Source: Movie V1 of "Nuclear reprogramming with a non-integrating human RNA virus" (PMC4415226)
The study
The authors test whether a measles virus vector carrying OCT4 can replace the OCT4 lentiviral vector (LV) when human BJ neonatal foreskin fibroblasts are reprogrammed with OCT4, SOX2, KLF4 and cMYC. They compare the resulting clones with a control clone made with four LVs, including their ability to differentiate.

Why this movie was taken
It shows the LV-derived control; a companion movie shows measles-vector-derived cells. Induced pluripotent stem cells (iPSCs) were plated on Matrigel-coated chamber slides, grown to confluency and put through a step-wise commercial cardiomyocyte differentiation kit. The culture was filmed live on a Zeiss Axiovert 200M with the ApoTome imaging system; the exact day of filming is not stated. It is a single grey-scale panel that looks like transmitted light, with no fluorescent marker or colour mentioned for the movie. No clock or scale bar is printed, and frame interval, duration and magnification are not given. The file has 407 frames.

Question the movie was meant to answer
After the cardiac differentiation protocol, do the cells show any movement, and if so, where in the field and with what pattern over time?

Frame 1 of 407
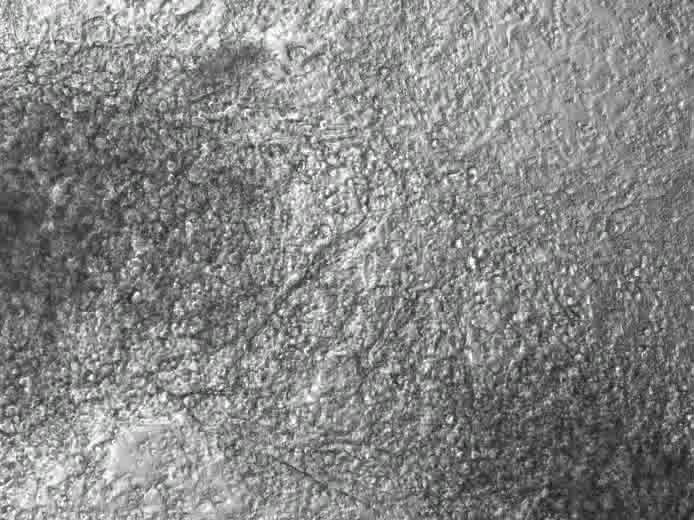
The culture is a dense, multilayered sheet descended from human foreskin fibroblasts, reprogrammed to pluripotency with four lentiviral factors and then taken through a cardiac differentiation protocol. In other human pluripotent cultures, such protocols guide cells through mesoderm to cardiac progenitors and then to immature cardiomyocytes, usually mixed with stromal and other non-cardiac cells. Those cardiomyocytes can fire spontaneously: membrane depolarisation opens L-type calcium channels, calcium release from the sarcoplasmic reticulum adds to the rise, and myosin pulls on actin until calcium is pumped away. Gap junctions spread the signal, so a coupled patch shortens together and tugs passively on its neighbours.

The movie asks whether this control clone made such tissue. Rhythmic, local shortening and recoil would argue for it; slow drift would suggest crawling or remodelling instead.

At this moment the cells have piled into thick, granular mounds that scatter and block transmitted light, separated by thinner, flatter areas and one smooth, sparsely covered gap. Long oblique cords cross the sheet and are probably folds or aligned cell bundles along lines of tension. Small refractile bodies are probably rounded or dying cells. Without a marker, no cell can be called a cardiomyocyte, and a single frame cannot show contraction.

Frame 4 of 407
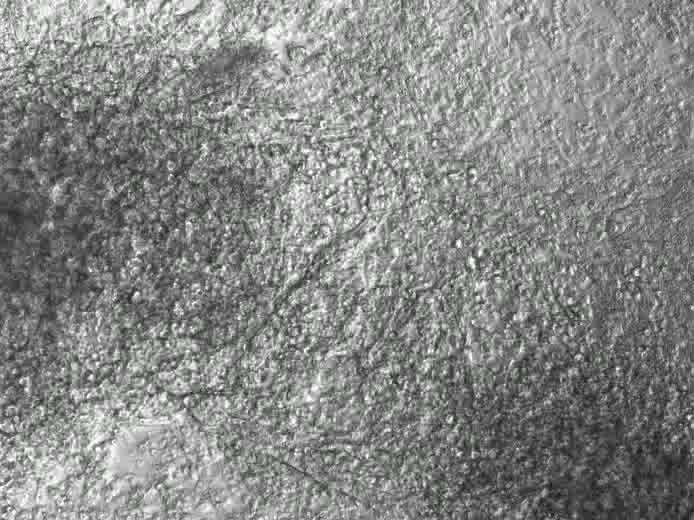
The sheet stays mechanically quiet over these first four frames. The granular mounds, the oblique cords, the edge of the sparsely covered gap and individual refractile cells all keep their positions relative to one another, with no shortening or recoil that stands out from the fine flicker of video compression.

This stillness does not settle whether cardiomyocytes are present. In other stem-cell-derived cardiac cultures, a beating patch rests between contractions: cytosolic calcium falls back to a low level, troponin–tropomyosin limits actin–myosin cross-bridge cycling, and the tissue holds its relaxed length until pacemaker-like depolarisation reaches threshold. This interval could lie within such a pause, or these cells may simply not contract. Because the frame interval is unknown, four frames could be too short to include a beat.

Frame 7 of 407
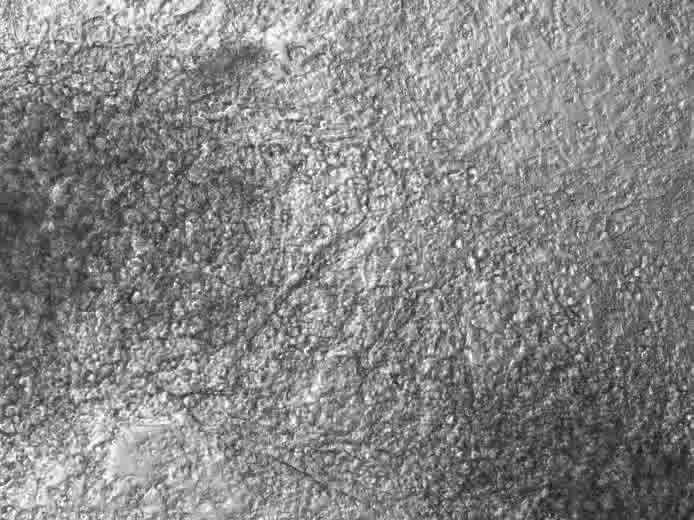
The culture stays at mechanical rest through frame 7. In the granular mound beside the sparsely covered gap, a bright refractile cell, the rounded cell at the gap's margin and the gap's edge all keep their spacing. The long oblique cords neither shorten nor bow. The small changes in texture are no larger than the compression flicker between neighbouring frames, so they do not count as contraction.

The sheet is therefore holding a steady balance of tension, probably set by adhesion to the Matrigel and the cells' resting actomyosin tone. No cell group is visibly pulling its neighbours out of place. Cardiomyocytes between beats would look like this, and so would non-contractile stromal cells. Seven frames without a beat only lengthen the quiet period, and without the frame interval that period cannot be compared with a beating rate.

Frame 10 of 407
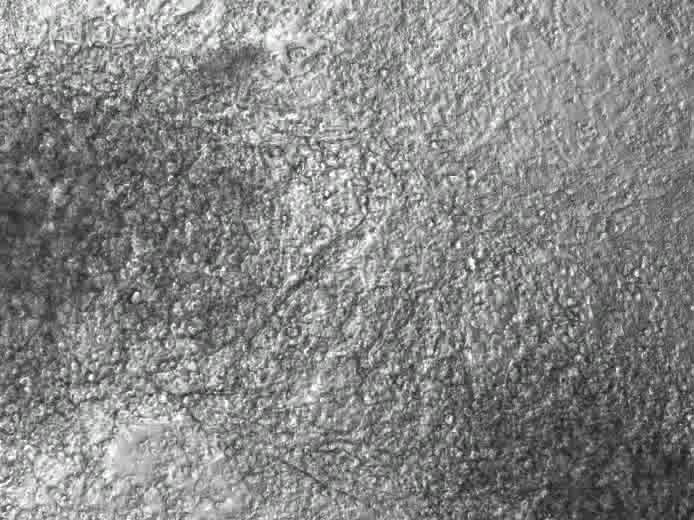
The culture contracts for the first time. Most of the sheet is at rest at frame 7, begins to move at frame 8, is fully displaced at frame 9 and is still largely displaced at frame 10. The flank between the main oblique cord and the curved ridge on the thinner side travels furthest, about two pixels, toward the dense mound. The cells around the sparsely covered gap move about one pixel the opposite way, also toward the mound, so the slightly altered gap margin is tissue being pulled.

Opposite flanks drawn toward a shared, nearly still belt between the mound and the gap are what active shortening would produce; stage movement would carry everything one way. The refractile cell in the dense mound hardly shifts because it lies close to that belt, and the smooth thin area beyond the ridge barely moves. In other human iPSC-derived cardiomyocytes, calcium entering through L-type channels triggers release from the sarcoplasmic reticulum (PMC3567046), which would switch on many cells together in this way. Some of the moving tissue may be passive and simply dragged, and one contraction does not yet show a rhythm.

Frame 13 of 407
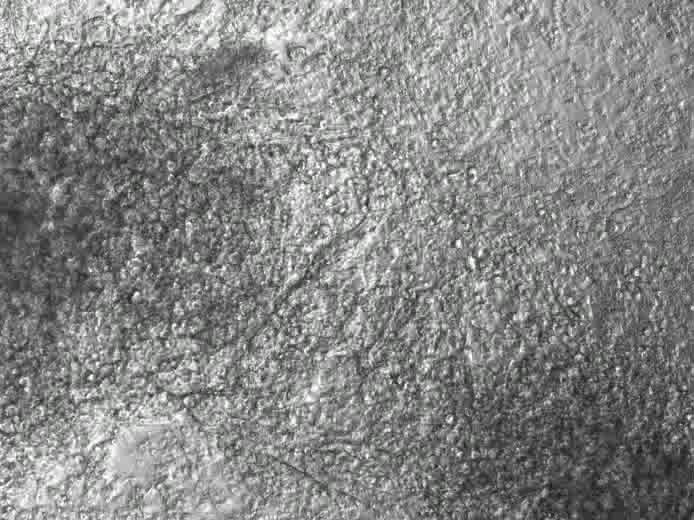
The sheet relaxes and recoils after its contraction. The flank beside the main oblique cord, still about 1.4 pixels out of place at frame 10, is within half a pixel of rest at frame 11 and within about a tenth by frame 13. The cells around the sparsely covered gap slide back in the opposite direction, so the redrawn look of the gap's margin belongs to this release and not to cells spreading.

The fast fall followed by a small, slower tail fits cardiomyocytes pumping calcium back into the sarcoplasmic reticulum so that cross-bridges detach, while the stretched neighbours and the Matrigel adhesions pull the tissue to its former length. The tail is probably viscoelastic creep of the thick tissue, though residual active tension would look the same. Return to the same arrangement argues against crawling or tearing. With a single contraction and recoil, it could still be an isolated twitch.

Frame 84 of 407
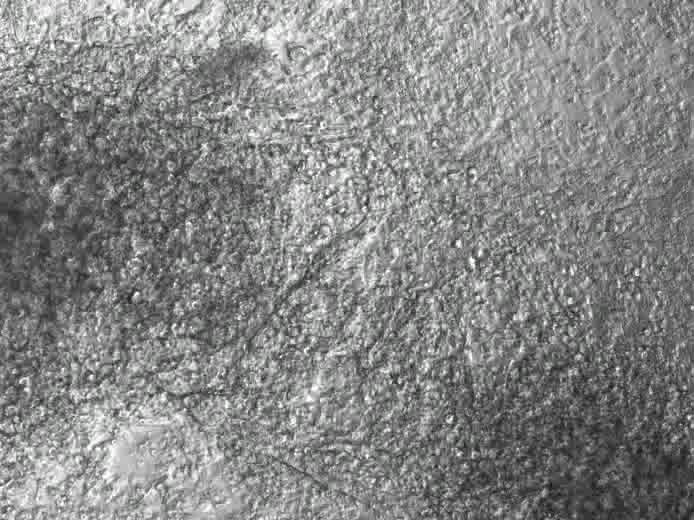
The culture beats rhythmically. Five further contractions peak near frames 23, 35, 49, 62 and 74, each displacing the flank beside the main oblique cord by close to two pixels and then returning it, and frame 84 falls in the rest after the last one. The spacing varies between about 11.5 and 13.5 frames.

Repeated beats of nearly equal size fit pacemaker-like depolarisation reaching threshold again and again in coupled cells, with full relaxation between beats. The mild variation in interval would be expected of immature pacemaking, though irregular frame capture could add to it. Because the flanks on both sides of the near-still belt move in the same beats, one driver probably serves the whole contracting region, through gap junctions, passive pulling or both.

The cord, the mounds and the gap keep their resting arrangement from frame 13 to 84, so the deformation is elastic. The steady position of the refractile cell in the dense mound does not argue against beating, because it lies near the belt where the opposing pulls meet.

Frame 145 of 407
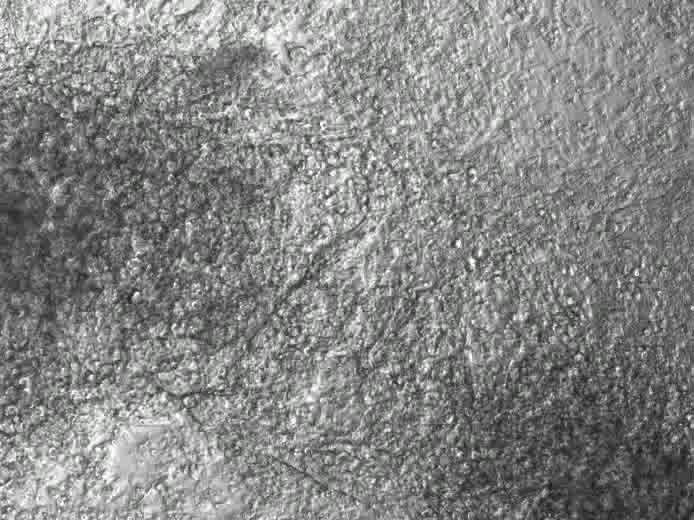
The tissue keeps beating, with contractions peaking near frames 86, 99, 111, 123 and 135 and frame 145 again close to rest. The intervals settle at about 12 to 12.7 frames, and the flank beside the main oblique cord still travels about two pixels per beat, so neither the drive nor the contraction fades.

The small cell cluster beside the gap's upper corner is a quiet site in this pattern. Its curved fold sharpens and softens because it lies in the belt between two flanks pulled toward each other, where net displacement is only about half a pixel. Little displacement there need not mean little force: cells in such a belt may shorten strongly while opposing pulls cancel, or may simply be well anchored. The greatest travel, on the flank beyond the cord, could in turn be compliant tissue carried by neighbours.

The cord, mounds and gap lie at rest where they did at frame 84, so this stretch of regular beating has not visibly remodelled the sheet.

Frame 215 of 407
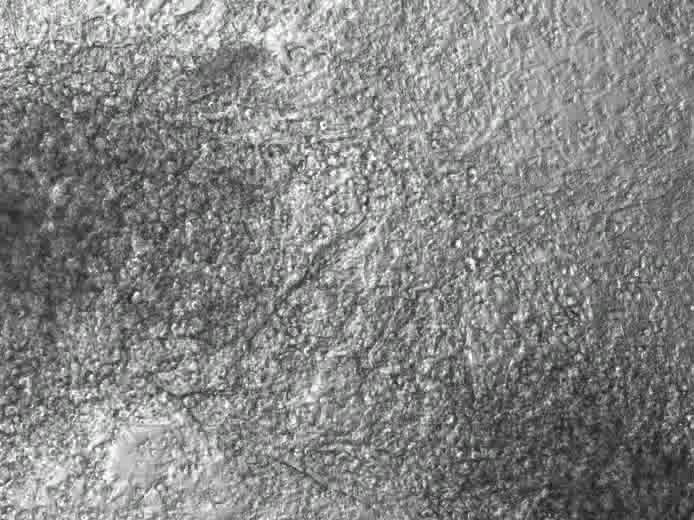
The sheet continues its rhythm with six contractions, near frames 148, 160, 172, 183, 194 and 206, and rests at frame 215. In the last of them, the cord's groove and the bright cells on both sides of it are drawn toward the dense mound from frame 205, are furthest displaced at 206, and are nearly back by 209. The cord shifts a little over one pixel and the cells between it and the curved ridge about two. The refractile cell within the dense mound moves only about a third of a pixel.

The cord is therefore carried within a much larger moving region; it is not the sole seat of contraction. A gradient of travel across coupled tissue fits cardiomyocytes shortening in the mound and its flank while softer tissue farther out is pulled along. Quick shortening followed by slightly slower re-lengthening would follow a brief calcium rise and its removal.

The beat near frame 183 looks smaller and briefer, but a missing frame near its peak would explain this as well as a weak beat. The resting arrangement of cord, mounds and gap matches frame 145. Cardiomyocyte identity remains an inference.

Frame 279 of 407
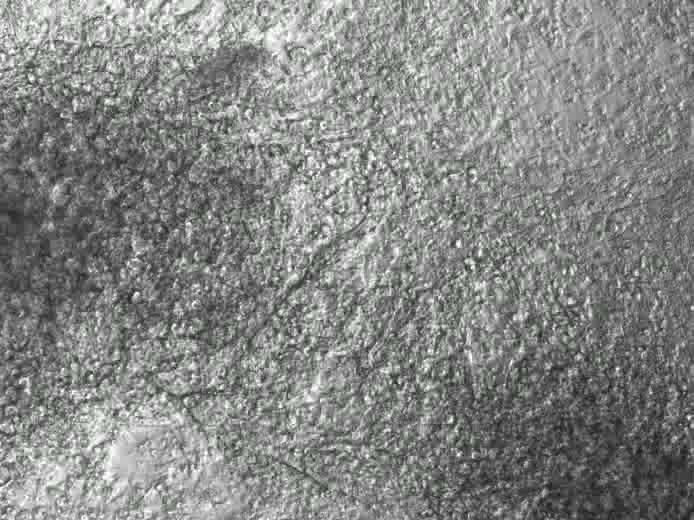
The sheet contracts five more times, near frames 219, 232, 246, 257 and 269, and frame 279 lies in the rest just before the next beat. Intervals range from about 12 to 13.5 frames. In the last beat the cord and the bright cells beside it are at rest at frame 267, displaced at 269, more than half restored at 270 and nearly at rest by 271. The bright cells on the thinner side move one to two pixels with the cord, so they belong to the moving region.

This last twitch looks more abrupt than the others although it reaches nearly the same displacement. A frame missing during its rise could cause that, so it is poor evidence for a faster contraction. Similar displacement from beat to beat suggests that each trigger recruits the same tissue, as gap-junction coupling would allow, with stretched surroundings resetting it each time.

Slow crawling would not reverse within three frames, and random compression error would not return at this interval in one consistent direction. The resting cord, mounds and gap are unchanged since frame 215. The rate in real time and the cell type remain unproven.

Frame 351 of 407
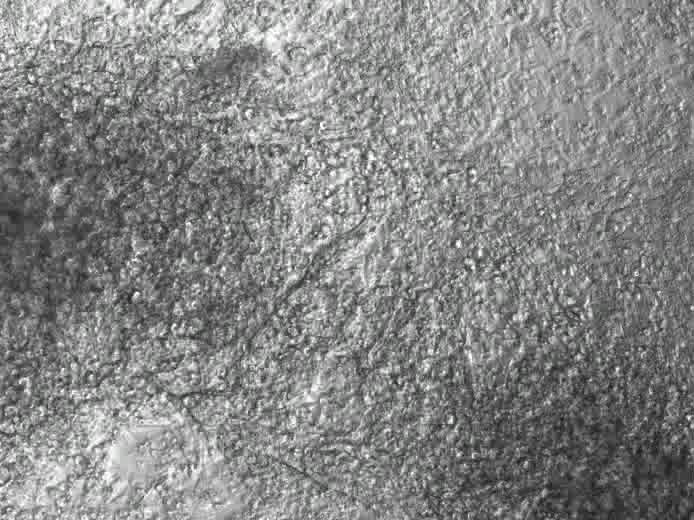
The beating becomes steadier: six contractions peak near frames 282, 294, 305, 317, 329 and 341, all within about half a frame of a 12-frame interval, and frame 351 is the last rest before another. The beat near 341 starts at 340, holds the cord and its flank displaced through 341 and 342, and releases most of the tissue at 343.

The moving regions are not perfectly in step. The cells around the gap and the second dark mound reach and leave their peak roughly half a frame before the far side of the first dense mound. A conducted impulse could cause this lag, but thick tissue could also respond more slowly to the same pull. In other human iPSC-cardiomyocyte sheets, the order in which regions contract does not necessarily follow the order of electrical excitation (PMC7511828), so this pattern cannot place the pacemaker. Compression in the dark mound may also blur such a short delay.

Frames 279 and 351 show the same resting cord, mounds and gap, so repeated activity has left no visible remodelling. Cardiomyocyte identity remains inferred.

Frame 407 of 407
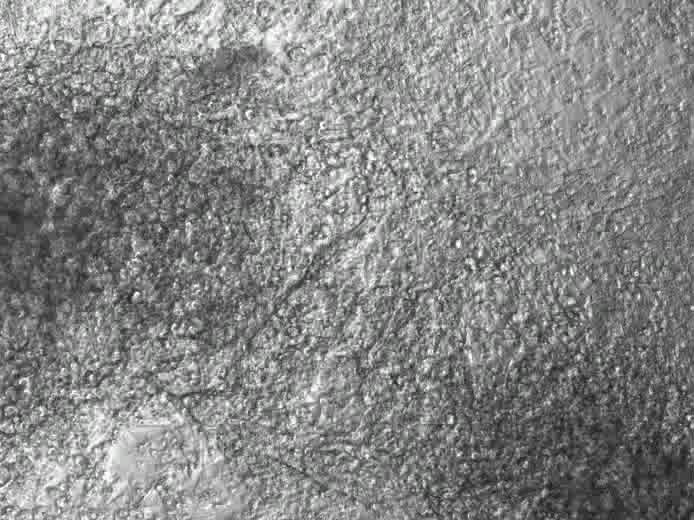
The sheet beats to the end, with five contractions near frames 353, 365, 377, 389 and 401, about 11.7 to 12.1 frames apart. In the last, the flank beside the main oblique cord begins to move at about frame 399, is fully displaced at 401, half released at 402 and near rest by 403 to 404. Its travel is still about two pixels, the same as in the first beats.

Unchanged amplitude and a steadier interval suggest one dominant driver and no fatigue or loss of coupling within this recording. Rhythmic, brief shortening with full relaxation between beats fits spontaneously active, coupled cardiomyocytes far better than crawling, which would be slow and directional, or compression error, which would not keep one direction and period.

The cord, mounds and gap end within about a pixel of where they began, so the beating is almost wholly elastic. This control culture therefore contains spontaneously contracting tissue over much of the field. Its rate in beats per minute is unknown without the frame interval, and contraction alone does not prove cardiac identity.

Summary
This LV-derived control culture contains coupled tissue that contracts rhythmically from near the start to the end of the movie. Thirty-three beats peak between frames 9 and 401, about 12 frames apart. Each displaces the tissue for about two to three frames at half height, followed by a longer rest. The first seven frames are a true pause; the first contraction starts at frame 8.

The pattern fits pacemaker-like depolarisation, a brief calcium rise that engages myosin, and relaxation as calcium is pumped away. Opposite flanks are pulled toward a nearly still belt between the dense mound and the sparsely covered gap, which argues against stage movement. Peak displacement is steady, at close to two pixels on the most mobile flank, and the cord, mounds and gap finish within about a pixel of where they began, so the beating is almost wholly elastic. Cardiomyocyte identity is inferred from behaviour; nothing in the movie marks it.

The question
Yes, the cells move, in regular contractions with full recovery. Where: roughly 85% of the field moves detectably. Travel is greatest between the main oblique cord and the curved ridge, where the tissue moves toward the dense mound; the cells around the gap move toward the mound from the other side. Travel is small in the belt between mound and gap, and smallest in the smooth thin area beyond the ridge, at about a tenth of the maximum. When: intervals range from about 11 to 13.6 frames until about frame 257, then stay within about half a frame of 12. The beats near frames 86, 183 and 269 look briefer, probably because a frame is missing from each. The companion movie of measles-vector-derived cells also beats regularly, about every 8 frames, but the rates cannot be compared or put in beats per minute without the frame intervals. Displacement does not separate cells that contract from cells that are dragged.

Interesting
First, the least-moving belt may be where force is greatest. Opposing pulls converge there, so its cells could shorten strongly and cancel one another's travel, or they could be passive and well anchored. The motion pattern is fairly certain, its cause is not. Calcium imaging and traction-force mapping, then cardiac troponin T staining of the same field, would separate these.

Second, the cells around the gap and the second dark mound complete each beat about half a frame before the far side of the dense mound. The delay repeats from beat to beat, but conduction, slow yielding of thick tissue or compression could produce it. In other human iPSC-cardiomyocyte sheets the order of contraction need not match that of excitation (PMC7511828). Fast voltage imaging would locate the initiation site, and gap-junction block would test coupling.

Third, the interval becomes steadier in the last third of the movie. This could be a pacemaker settling after a disturbance such as handling or a temperature change, though uneven frame capture may explain part of it. I have moderate confidence in the change and low confidence in the cause. Timestamped recording, with HCN-channel block to test the pacemaker current, would answer it. The slow feature crossing the kymograph between frames 30 and 150 is a separate matter: several similar small bodies drift in nearly the same direction across the field, so it is more likely loose material carried over the cells than a crawling cell, and it leaves the sampled line by drifting sideways.

